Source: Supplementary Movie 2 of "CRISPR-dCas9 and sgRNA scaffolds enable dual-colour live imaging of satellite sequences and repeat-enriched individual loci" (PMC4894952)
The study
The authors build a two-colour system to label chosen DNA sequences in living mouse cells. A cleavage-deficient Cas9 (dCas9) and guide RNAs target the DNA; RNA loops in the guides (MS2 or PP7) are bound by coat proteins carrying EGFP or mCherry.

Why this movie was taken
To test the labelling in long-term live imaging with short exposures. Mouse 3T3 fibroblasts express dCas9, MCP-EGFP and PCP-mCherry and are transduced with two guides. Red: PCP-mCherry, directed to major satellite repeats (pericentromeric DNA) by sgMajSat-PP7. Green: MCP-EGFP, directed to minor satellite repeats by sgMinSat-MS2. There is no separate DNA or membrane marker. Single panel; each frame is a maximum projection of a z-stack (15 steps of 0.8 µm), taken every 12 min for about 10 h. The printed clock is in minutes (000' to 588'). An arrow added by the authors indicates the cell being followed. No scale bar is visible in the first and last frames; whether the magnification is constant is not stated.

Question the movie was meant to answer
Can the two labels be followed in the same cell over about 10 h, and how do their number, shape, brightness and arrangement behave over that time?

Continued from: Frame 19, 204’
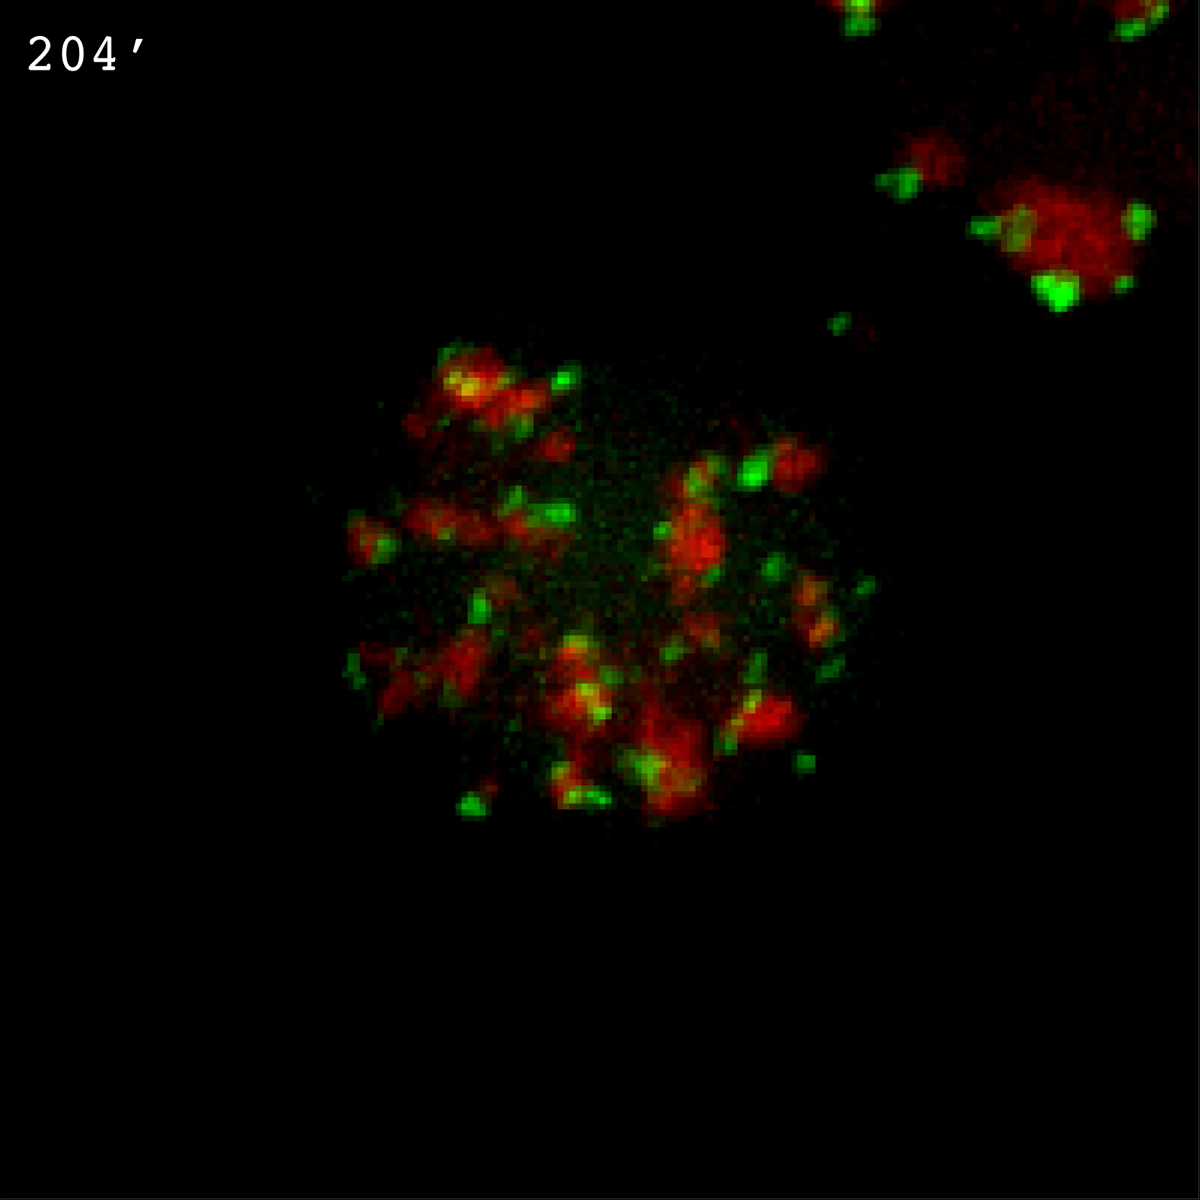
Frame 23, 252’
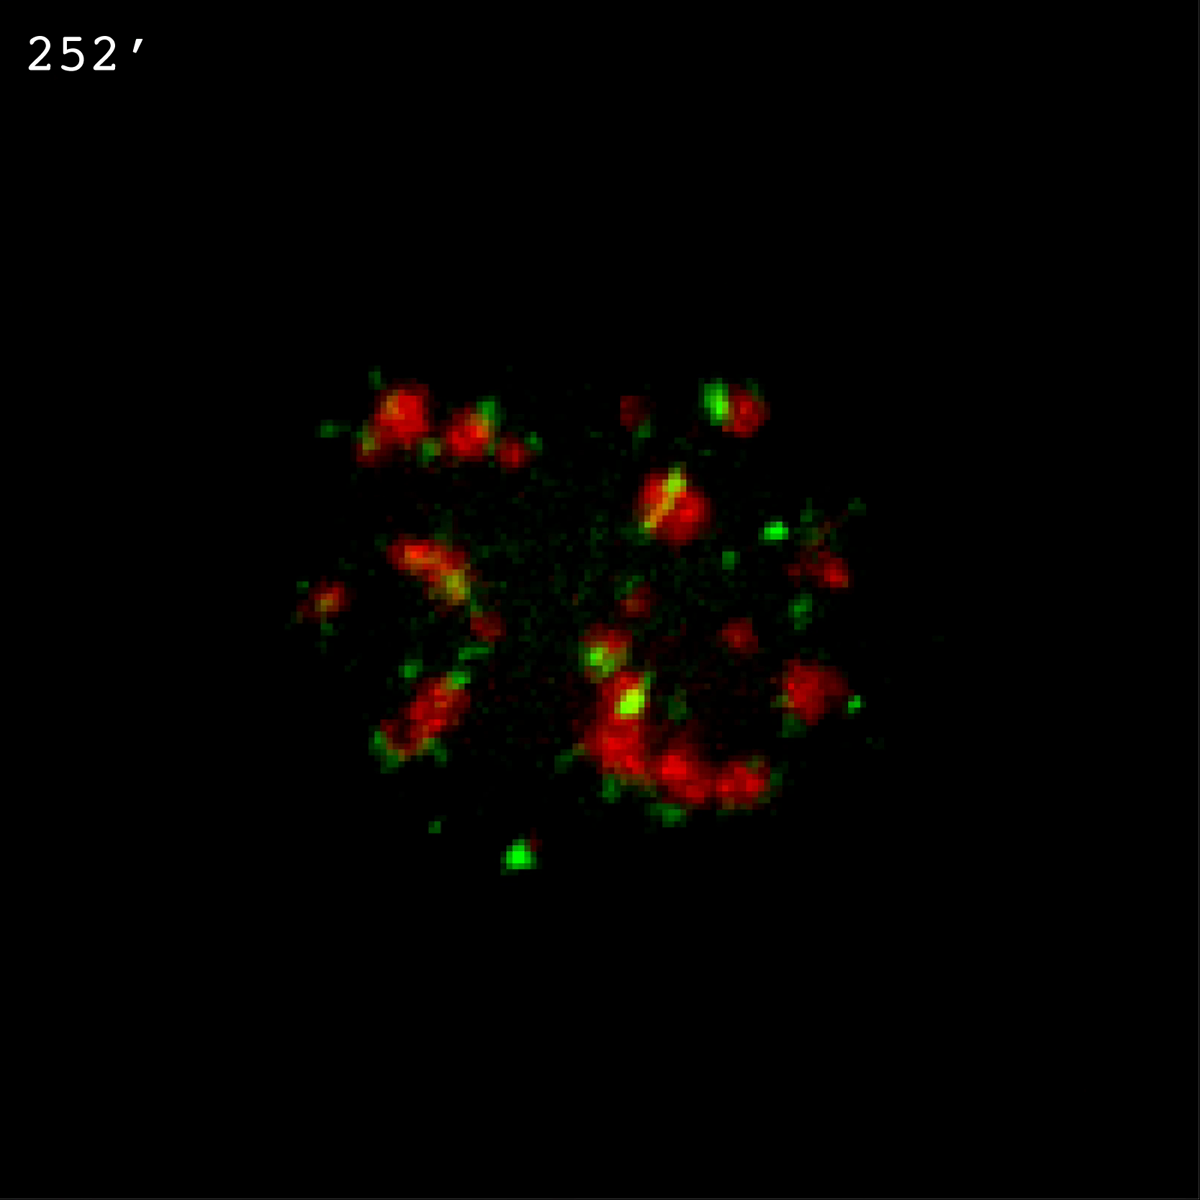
The marked daughter is consolidating its pericentromeric heterochromatin into more distinct chromocentres. Ragged PCP-mCherry patches at 204' become rounder, better-separated bodies by 240'-252', clearest in the upper inner one, whose extra lobe is no longer apparent. Pericentromeres condensing and cohering as G1 proceeds are a likely cause, though sharper focus and lower background may exaggerate it. In other mouse fibroblasts the size and compaction of these bodies did not depend on HP1 (PMC7163299), while HMGA1 bundles satellites from different chromosomes (PMC5957525).

This is not simple merging. The top cluster resolves into two or three bodies, while the lower clusters look continuous at 228', then like a chain of lobes at 252'. Such contacts may be loose or only projected, so I cannot count fusions. MCP-EGFP foci still mark many bodies, mostly at their edges; the bar across the upper inner body may be a focus on its near or far surface.

The nucleus rocks rather than turning steadily: about 6° counterclockwise by 216', 15° clockwise by 228', then about 24° counterclockwise by 252'. The body-poor zone persists through this, making tilt alone a weaker explanation; an unmarked nucleolus could occupy it.

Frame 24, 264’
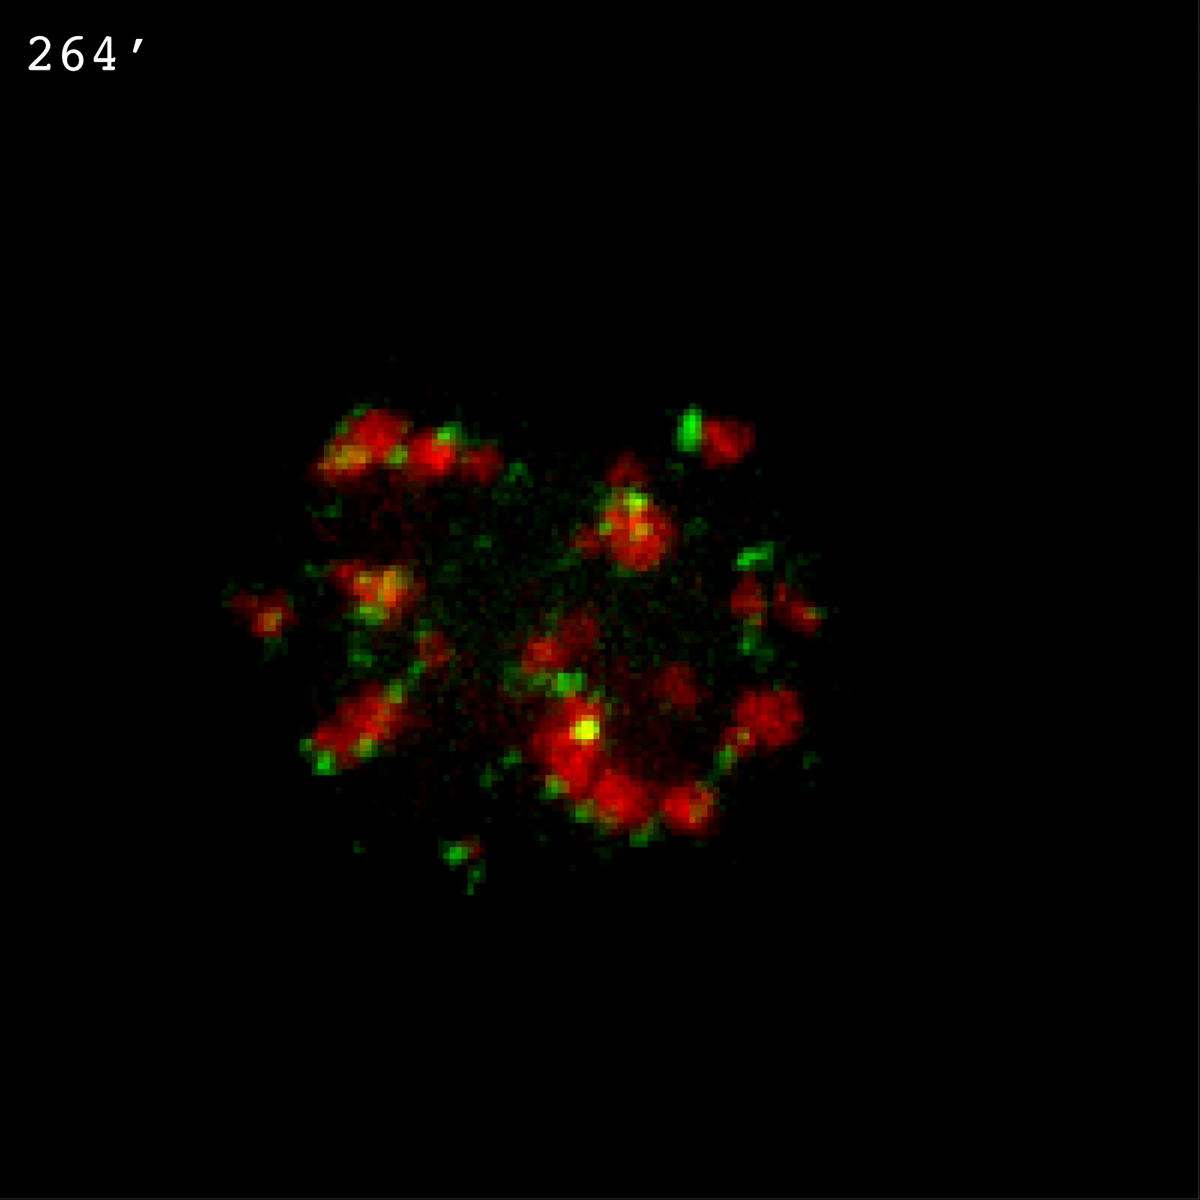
The marked daughter keeps its early-G1 layout while its centromeres jostle locally. Nearly every body moves the same way, which could be cell migration or stage drift because no neighbour is in view. Allowing for that, the nucleus turns clockwise by only a few degrees, more of the rocking already seen.

Some motion is not shared. A small PCP-mCherry body above the upper inner chromocentre closes much of the gap to it and now appears to touch it, and another small lobe abuts its side. Pericentromeres may be meeting by constrained diffusion, but overlap in depth would look alike. These contacts weaken my 252' claim that this chromocentre had rounded up. Meanwhile, the end lobe of the lower chain now shows a gap from its neighbour, so that contact was loose or only projected.

The MCP-EGFP bar has become a cap and a few spots on the inner chromocentre, suggesting several minor satellites around its surface, seen at a new angle. The body-poor zone persists.

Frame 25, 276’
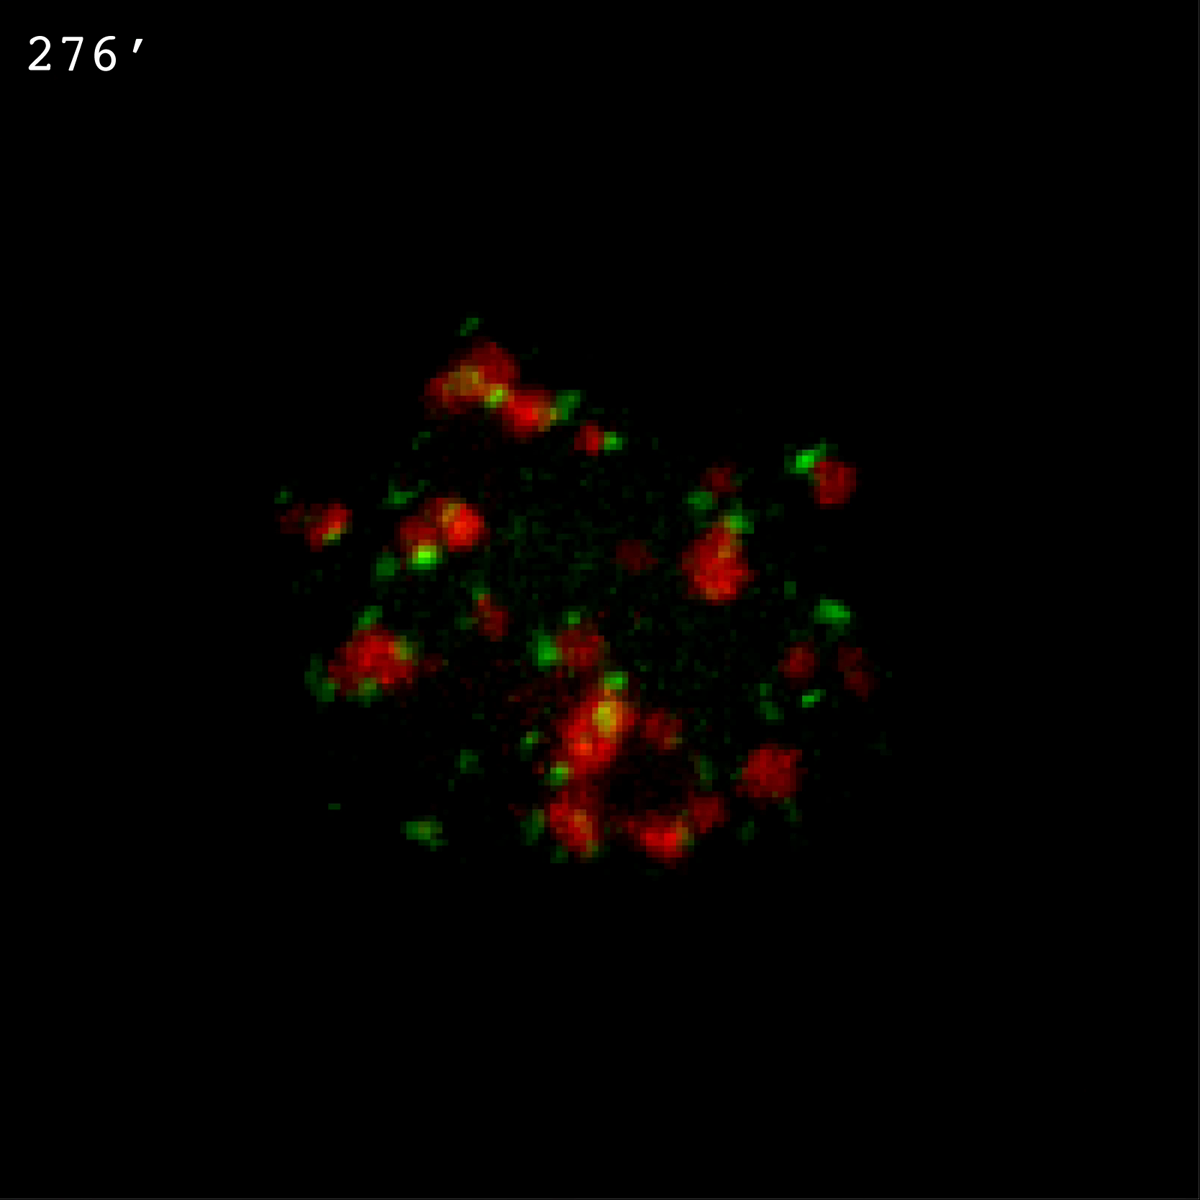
The marked daughter's nucleus turns almost as a unit, about 20° clockwise in 12 min. The top centromere cluster swings right, the right-hand bodies move down, the lower ones left and the left ones up, while distances across the nucleus hardly change. It continues the slight clockwise turn seen by 264', so cytoskeletal pulling on the envelope remains the likely driver.

Local contacts do not all survive. The small PCP-mCherry bodies above and beside the upper inner chromocentre now stand apart from it, so the contacts I noted at 264' were transient or only projected, not fusion. The lower chain also opens beyond what the turn predicts, with gaps between its lobes.

Those lobes and smaller bodies now partly ring a dark hollow, possibly a nucleolus, around which mouse chromocentres often gather. Faint MCP-EGFP speckle in the central body-poor zone makes a nucleolus less certain there. MCP-EGFP foci stay beside most bodies, so both labels tolerate the motion.

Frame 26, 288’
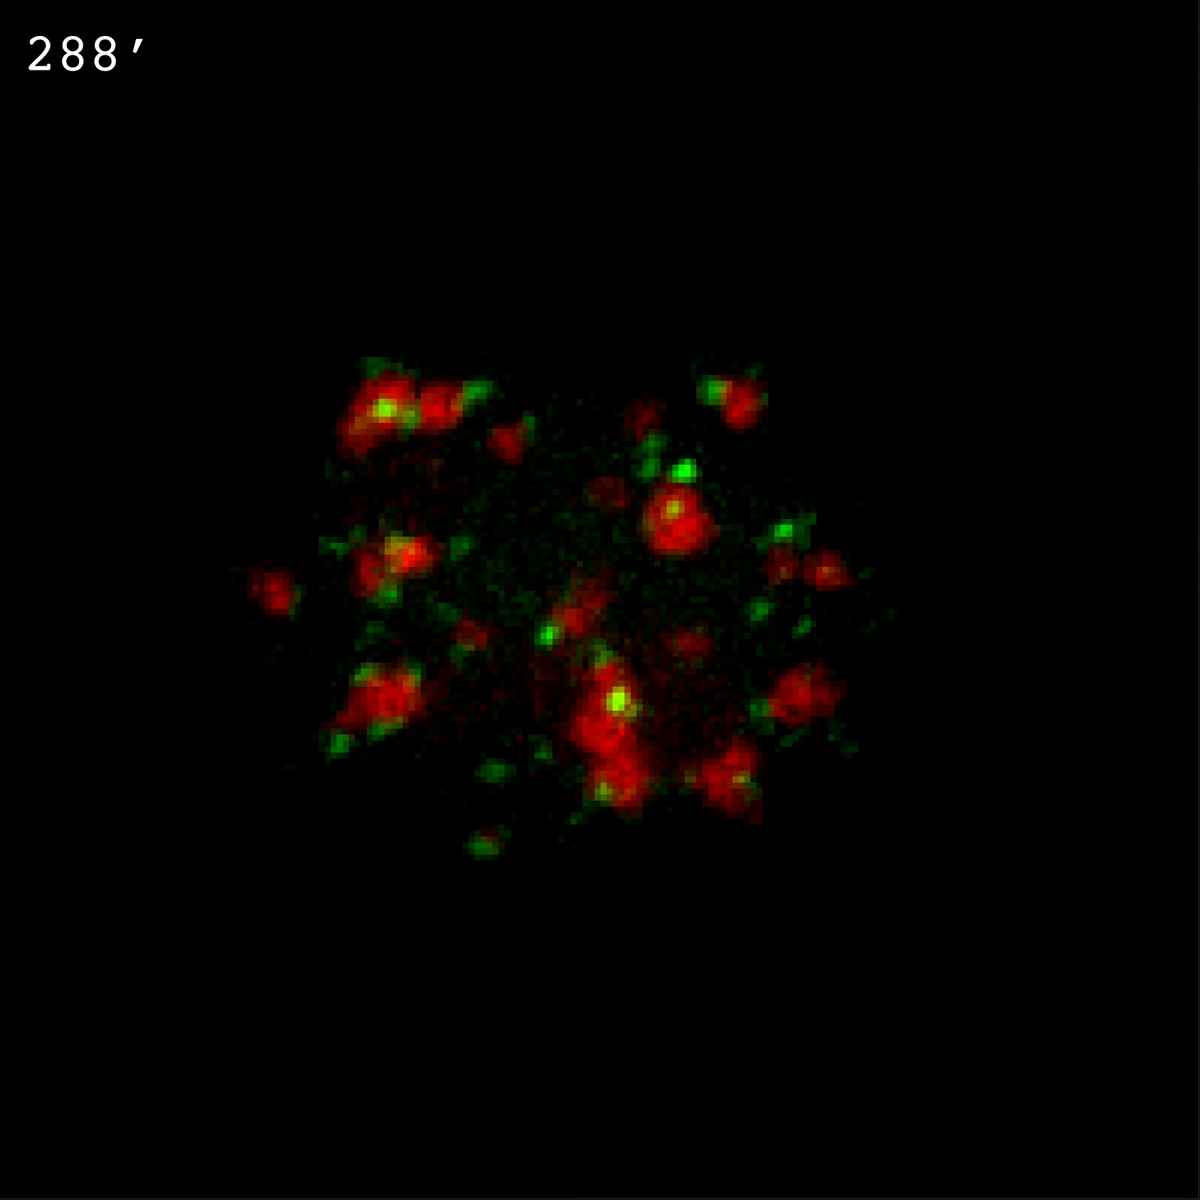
The marked daughter's nucleus swings back, turning roughly 15–20° counterclockwise and nearly cancelling the clockwise turn of the previous 12 min. The top centromere cluster moves left, the left bodies down, the lower ones right and the right-hand ones up, while distances across the nucleus stay within a few percent. Reversal of this size suggests that cytoskeletal forces on the envelope fluctuate in direction rather than drive steady rotation.

Around the lower chain, pericentromeres also move relative to one another. Two PCP-mCherry lobes that had separated are again continuous, while the next gap widens and the two bodies beyond it now read as one irregular mass. Such back-and-forth fits loose contacts or changing overlap in depth, not settled fusion. The ring I described at 276' has opened, with faint PCP-mCherry haze inside, so its hollow is weaker evidence for a nucleolus.

The upper inner chromocentre looks rounder, with one MCP-EGFP focus over it and another just outside its edge, probably minor satellites seen at a new angle.

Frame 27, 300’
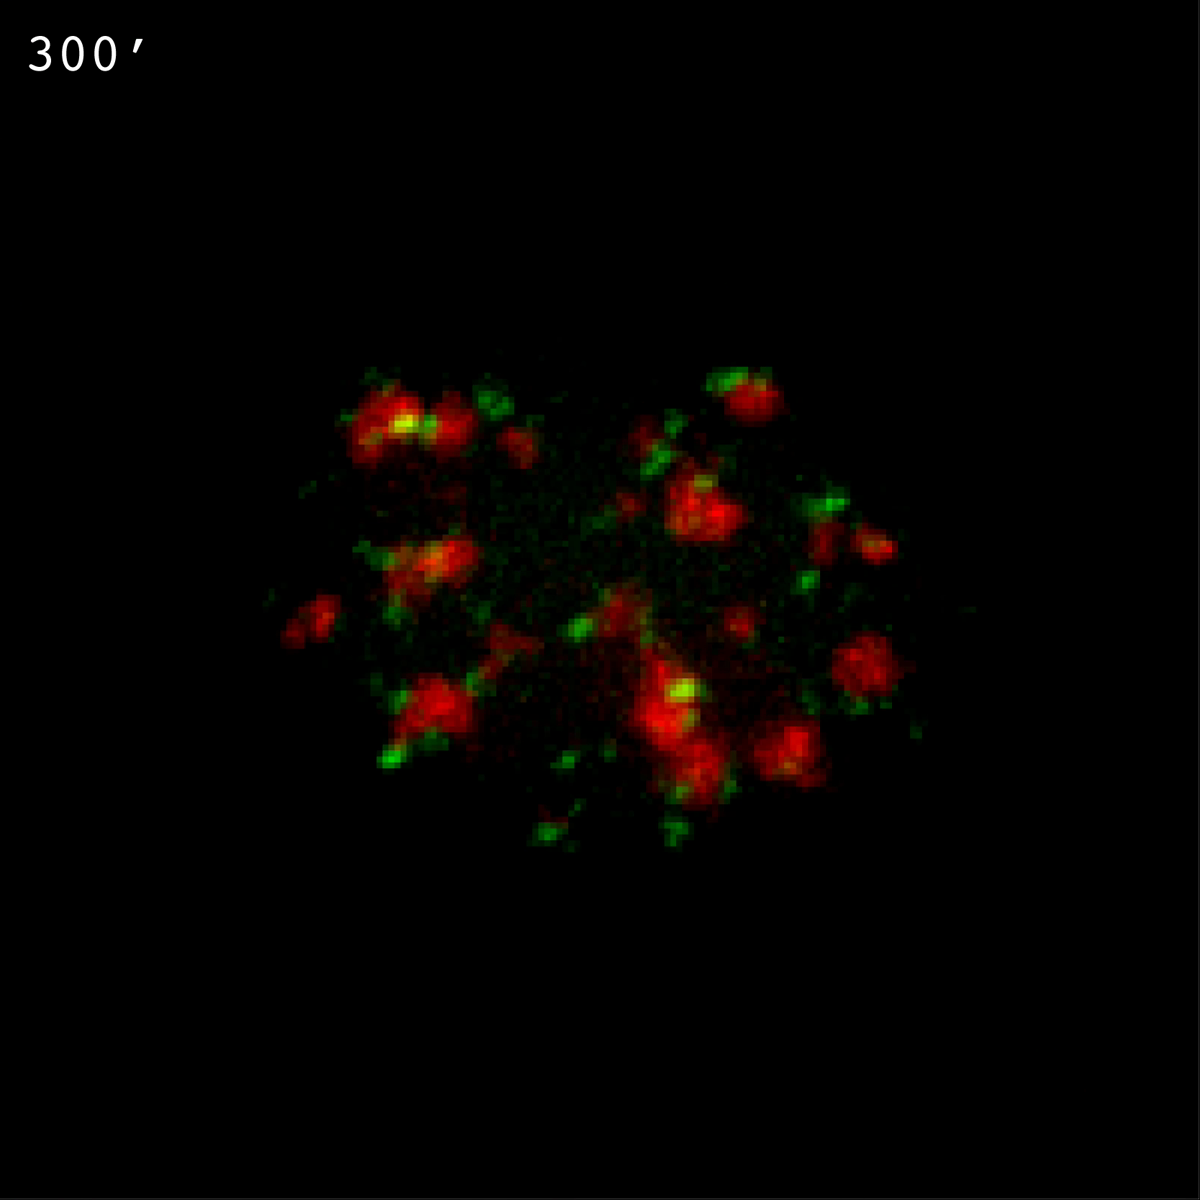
The marked daughter's nucleus keeps turning counterclockwise but more slowly, roughly 6–10° against the 15–20° of the previous interval. The whole centromere set also shifts to the right, by cell movement or stage drift, as no neighbour is in view to decide. Net pulling on the envelope has probably weakened without changing sign, so this swing outlasts one 12-min step.

Local contacts remain loose. The two joined PCP-mCherry lobes of the lower chain stay continuous, but the lower one swings further than the turn predicts, narrowing its gap to the lower-right body. Faint PCP-mCherry and MCP-EGFP signal now spans the gap above the chain, which may be a stretched satellite array or merely overlap in depth.

The upper inner chromocentre is notched again, so the rounding I noted at 288' was not settled compaction. Its bright outer MCP-EGFP focus is no longer distinct; one dimmer focus sits on its upper edge. As foci elsewhere persist, a changed angle or overlap is likelier than general label loss.

